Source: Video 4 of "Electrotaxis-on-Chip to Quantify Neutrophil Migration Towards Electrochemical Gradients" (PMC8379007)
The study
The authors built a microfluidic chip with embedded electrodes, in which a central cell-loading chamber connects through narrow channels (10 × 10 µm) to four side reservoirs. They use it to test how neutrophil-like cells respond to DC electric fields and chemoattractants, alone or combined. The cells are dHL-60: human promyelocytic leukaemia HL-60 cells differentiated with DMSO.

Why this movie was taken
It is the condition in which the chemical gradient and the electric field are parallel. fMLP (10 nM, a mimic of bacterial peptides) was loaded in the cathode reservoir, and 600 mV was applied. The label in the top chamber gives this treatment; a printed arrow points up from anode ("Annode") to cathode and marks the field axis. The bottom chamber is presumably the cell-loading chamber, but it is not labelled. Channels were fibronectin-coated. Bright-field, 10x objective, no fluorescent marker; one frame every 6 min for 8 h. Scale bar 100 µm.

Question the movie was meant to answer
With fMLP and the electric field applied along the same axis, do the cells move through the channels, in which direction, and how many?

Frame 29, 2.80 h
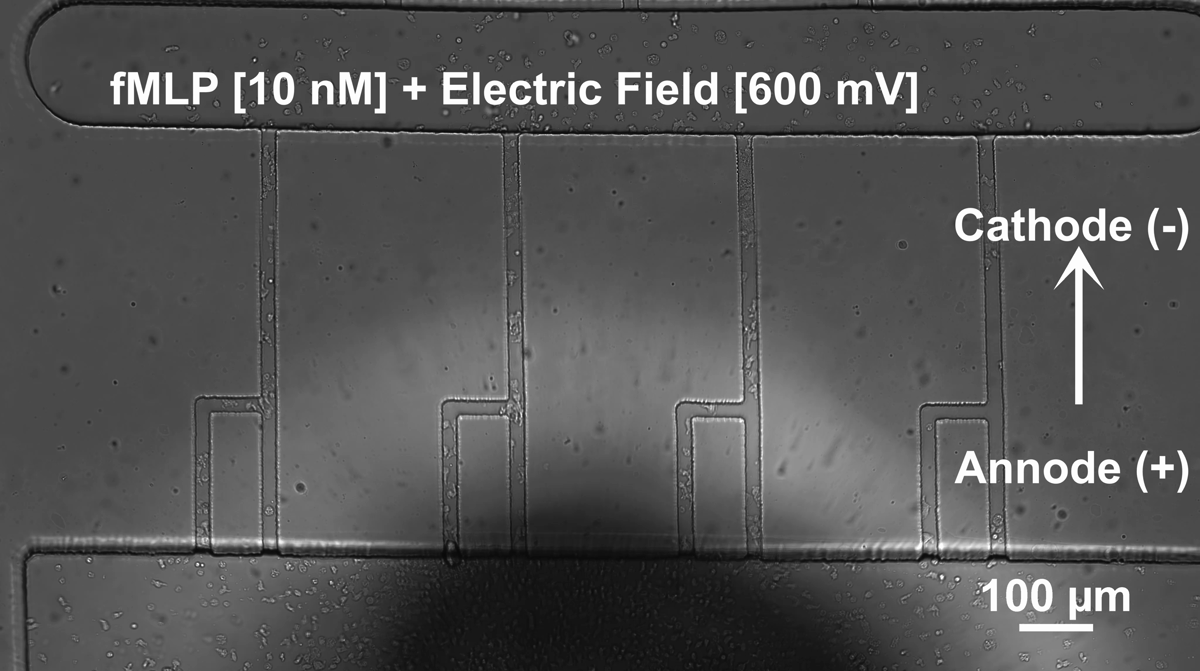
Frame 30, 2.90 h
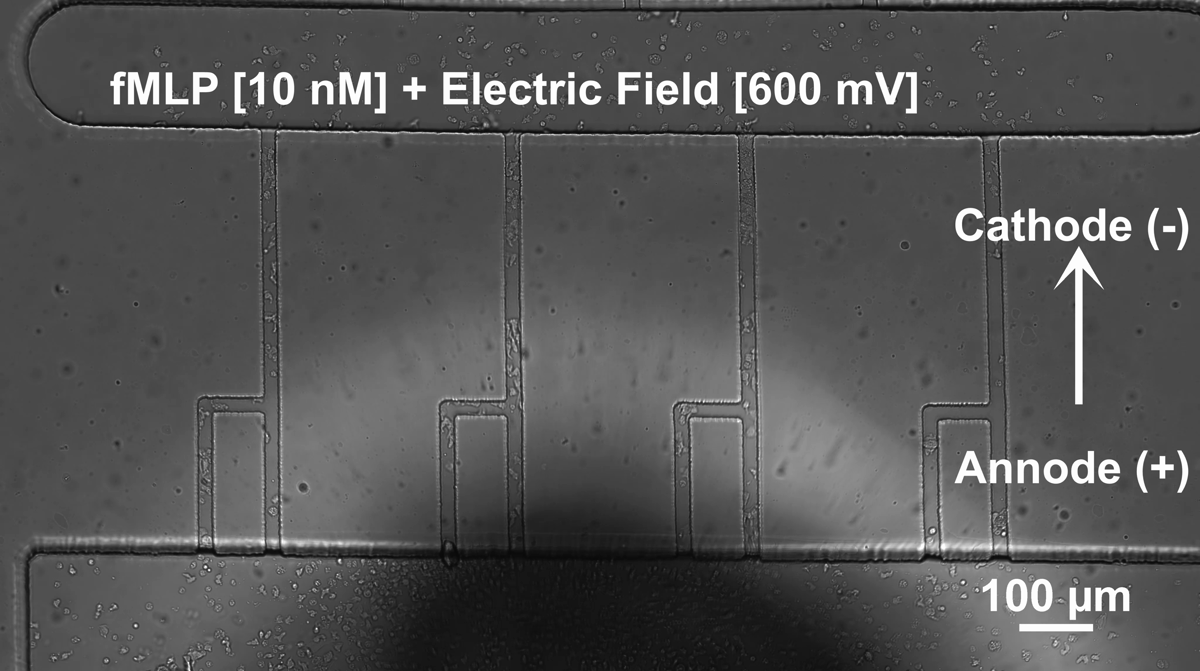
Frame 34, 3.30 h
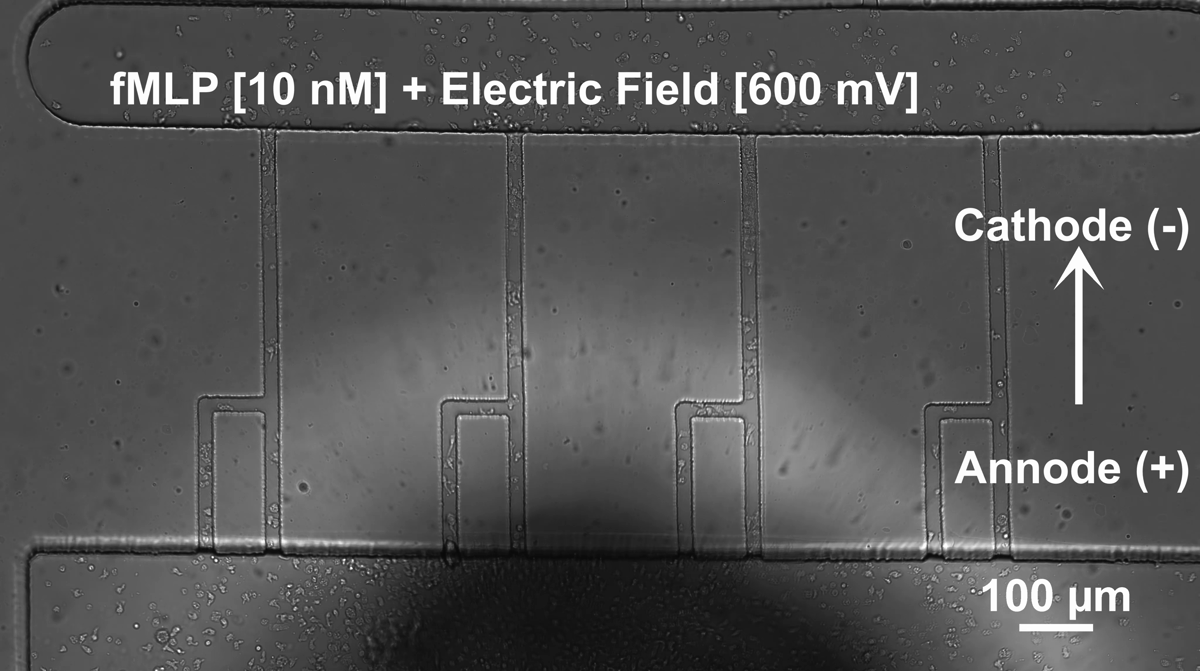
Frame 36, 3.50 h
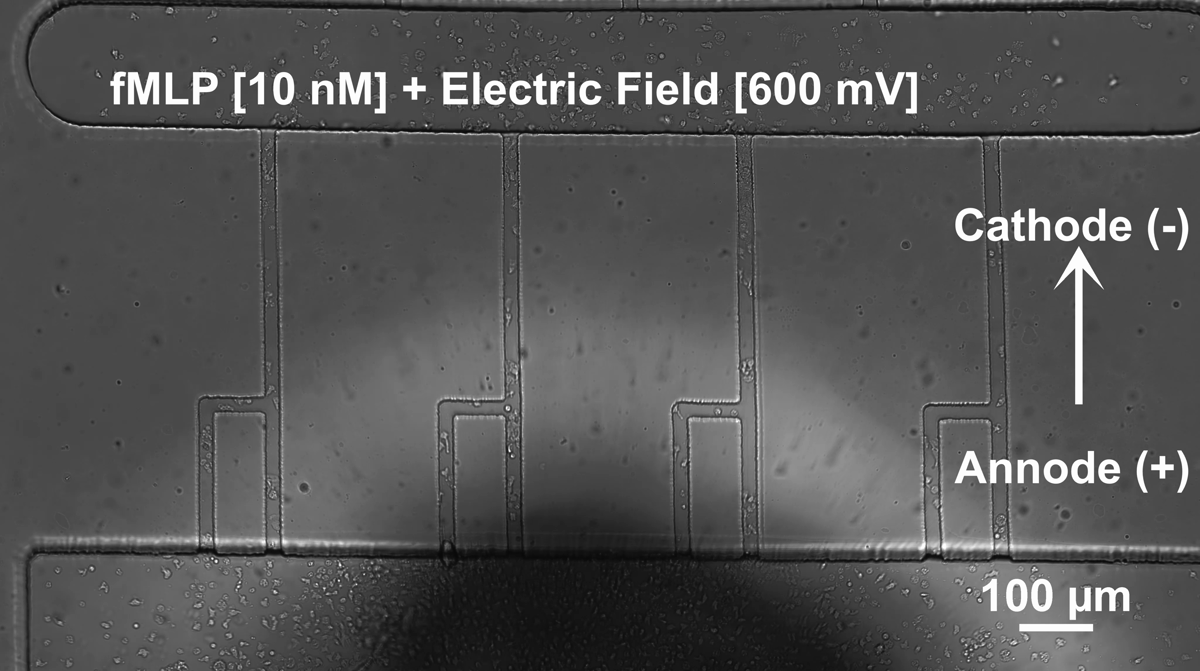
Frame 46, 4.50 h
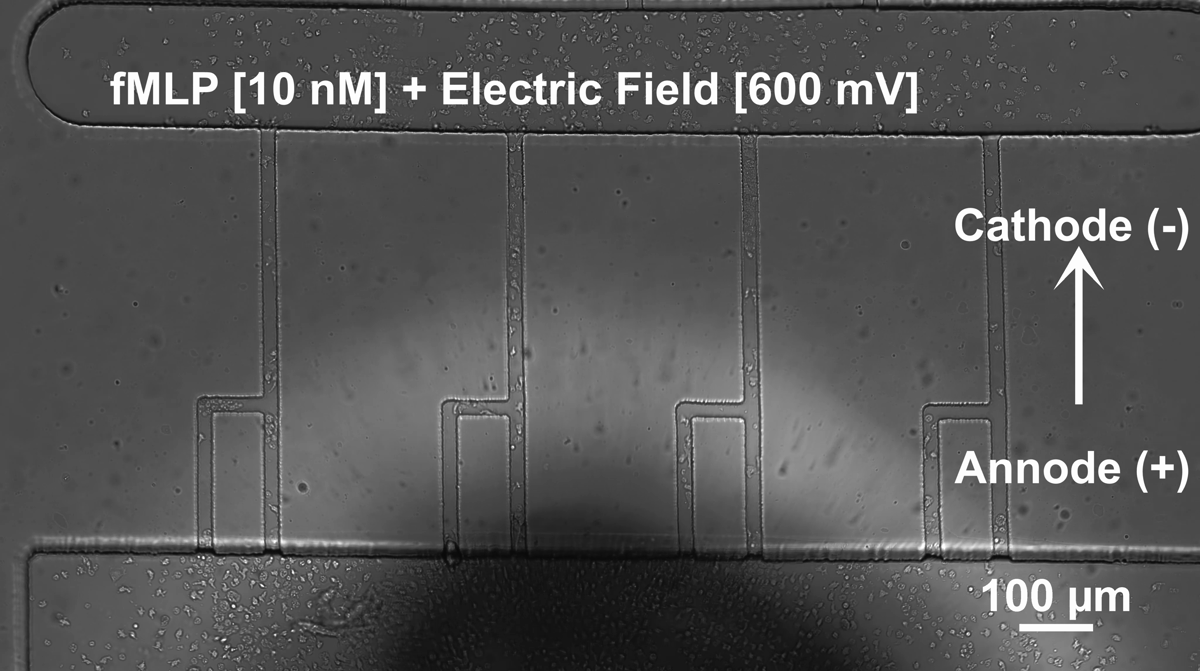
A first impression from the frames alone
The loading chamber thins near the mouths, then refills with cells from beyond the view. Seen: the zone below the third and fourth mouths looks sparse at about 1.2-1.6 h. From about 2.6 h it fills with many cells, which stay to 8 h while emigration continues. Inference: local depletion is followed by a delayed, longer-range recruitment. Small peptides should diffuse through the roughly 0.6 mm channels in minutes, so a delay of hours does not fit simple arrival of fMLP at the mouths. Possible causes are the slow spread of a shallow gradient into the wide chamber, LTB4 relay from early responders, or ordinary crawling time from farther away. Slow chamber flow or settling of suspended cells is the main non-biological alternative.

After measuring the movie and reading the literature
Packed loading hole refills the cell chamber
The zone near the channel mouths fills after about two hours as cells spread out from under the loading hole, and it fills after a similar delay in the one movie that has no chemical attractant.

What is untested comes first: no cell was tracked, no movie lacks an electric field, and a flow-marker test failed. So the source of the cells is better supported than how they move.

The chamber beside the channel mouths does fill. Counts along the mouth wall roughly double, from about 100-120 objects in the first hour to about 240, without image drift. The dark disc is the rim of the hole used for loading (Figs 2C and 5B). With contrast evened out, cells gather in the bottom of the disc by 1.2-1.6 h, when the chamber was described as sparse. They then spread outward: 8 of 9 bands reach half of their final number in order of distance, from 1.8 h in the centre to 5.0 h at the far left; the ninth, at the far right, never fills. The earlier thinning is not beyond counting noise.

Two of three other movies fill too. Video 3, the only one with the hole in view, shows it packed for over six hours while cells outside rise from 941 to about 2400. Density rises in all five viewed sectors, but unevenly: at 200-260 um it arrives at 0.6 h down-right, 0.8 h toward LTB4 and 1.6 h toward the cathode. The starting halo is uneven, so neither bias nor its absence can be claimed. Video 1, without chemoattractant, fills at 2.5 h against 2.1 h here. On that one movie, an fMLP-specific delay is not needed, whether by slow peptide spread or LTB4 relay. The first reader's third option, travel time from farther away, is favoured.

Several results cut the other way. Video 2, facing the anode, does not fill, though it holds few cells. Fig 6 shows almost no movement of cells in medium without a field, so spontaneous crawling cannot be taken for granted; the field may have made cells motile. The front's shape does not settle random spread against steady advance. Irregular cell shapes favour crawling, but flow or pushing of the heap is still possible. Both port and outside counts fall late in Video 3, unexplained.

The paper pictures the packed hole and notes that its position could be better controlled, but does not describe or plot the refill (all six figures). LTB4 relay is established elsewhere (PMC8262914). What is left as new is a time course of cell supply in this chip: mainly a device effect, of low biological interest.

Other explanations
1. LTB4 relay started by fMLP responders: about 5% as main cause. For: relay is established in neutrophils. Against: similar delay in Video 1 without fMLP (1 movie); front runs from port to walls. Field-driven relay is untested.
2. Slow spread of fMLP into the chamber: about 3%. Against: Video 1; gradient forms in the channels within 15 min in the sister chip (PMC6422936), though spread into the chamber was not measured.
3. Flow or settling, alone or pushing the heap outward: about 15%. For: uneven halo, rafts/debris shifting in the main movie, no working flow marker. Against: localised two-sided front, irregular cell shapes; uniform settling does not fit the ordered arrival.
4. Field-guided movement in the open chamber: about 7%. For: Video 2 does not fill; all filling movies have 600 mV. Against: in Video 3 the cathode sector is the slowest of the four sectors measured at 200-260 um; modelled chamber potential is nearly uniform (Fig 2D).
5. Field-induced or stimulus-induced motility without direction, and self-generated gradient or repulsion: both are versions of the outward spread, not separable here.

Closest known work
Nearest: PMC8379007 (opened; source), same chip; Fig 2C shows the packed hole. Left as new: only the time course of chamber filling.
PMC6422936 (opened by keyword), predecessor chip: 500,000 dHL-60/10 uL loaded centrally, gradient within 15 min; no refill front in the passages read.
PMC7804120 (opened by keyword): dHL-60 leaving a loading chamber and swarming to zymosan; cells converge on a target, here they spread from a source.
PMC8262914 (opened by keyword): LTB4 exosomes widen recruitment to fMLP, the reader's proposed mechanism; not tested here.
PMC4196730 (abstract only): melanoma dispersal by self-generated LPA gradient; PMC4010531 (abstract only): AprA disperses dense Dictyostelium. Same outward spread from high density, with mechanisms untested here.

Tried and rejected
Image drift as cause: rejected. Start at 2.6 h: rejected; the front is in the shadow about 1 h earlier. Thinning under mouths 3-4: not beyond noise. fMLP as necessary for the delay: not supported, on one movie (Video 1). Even spread in all directions: rejected in Video 3. Square-root-of-time law: undecided. Round-cell flow marker: failed, discarded. Single-cell tracking and orientation at the port rim: not attempted, because of large steps between frames and optical distortion.

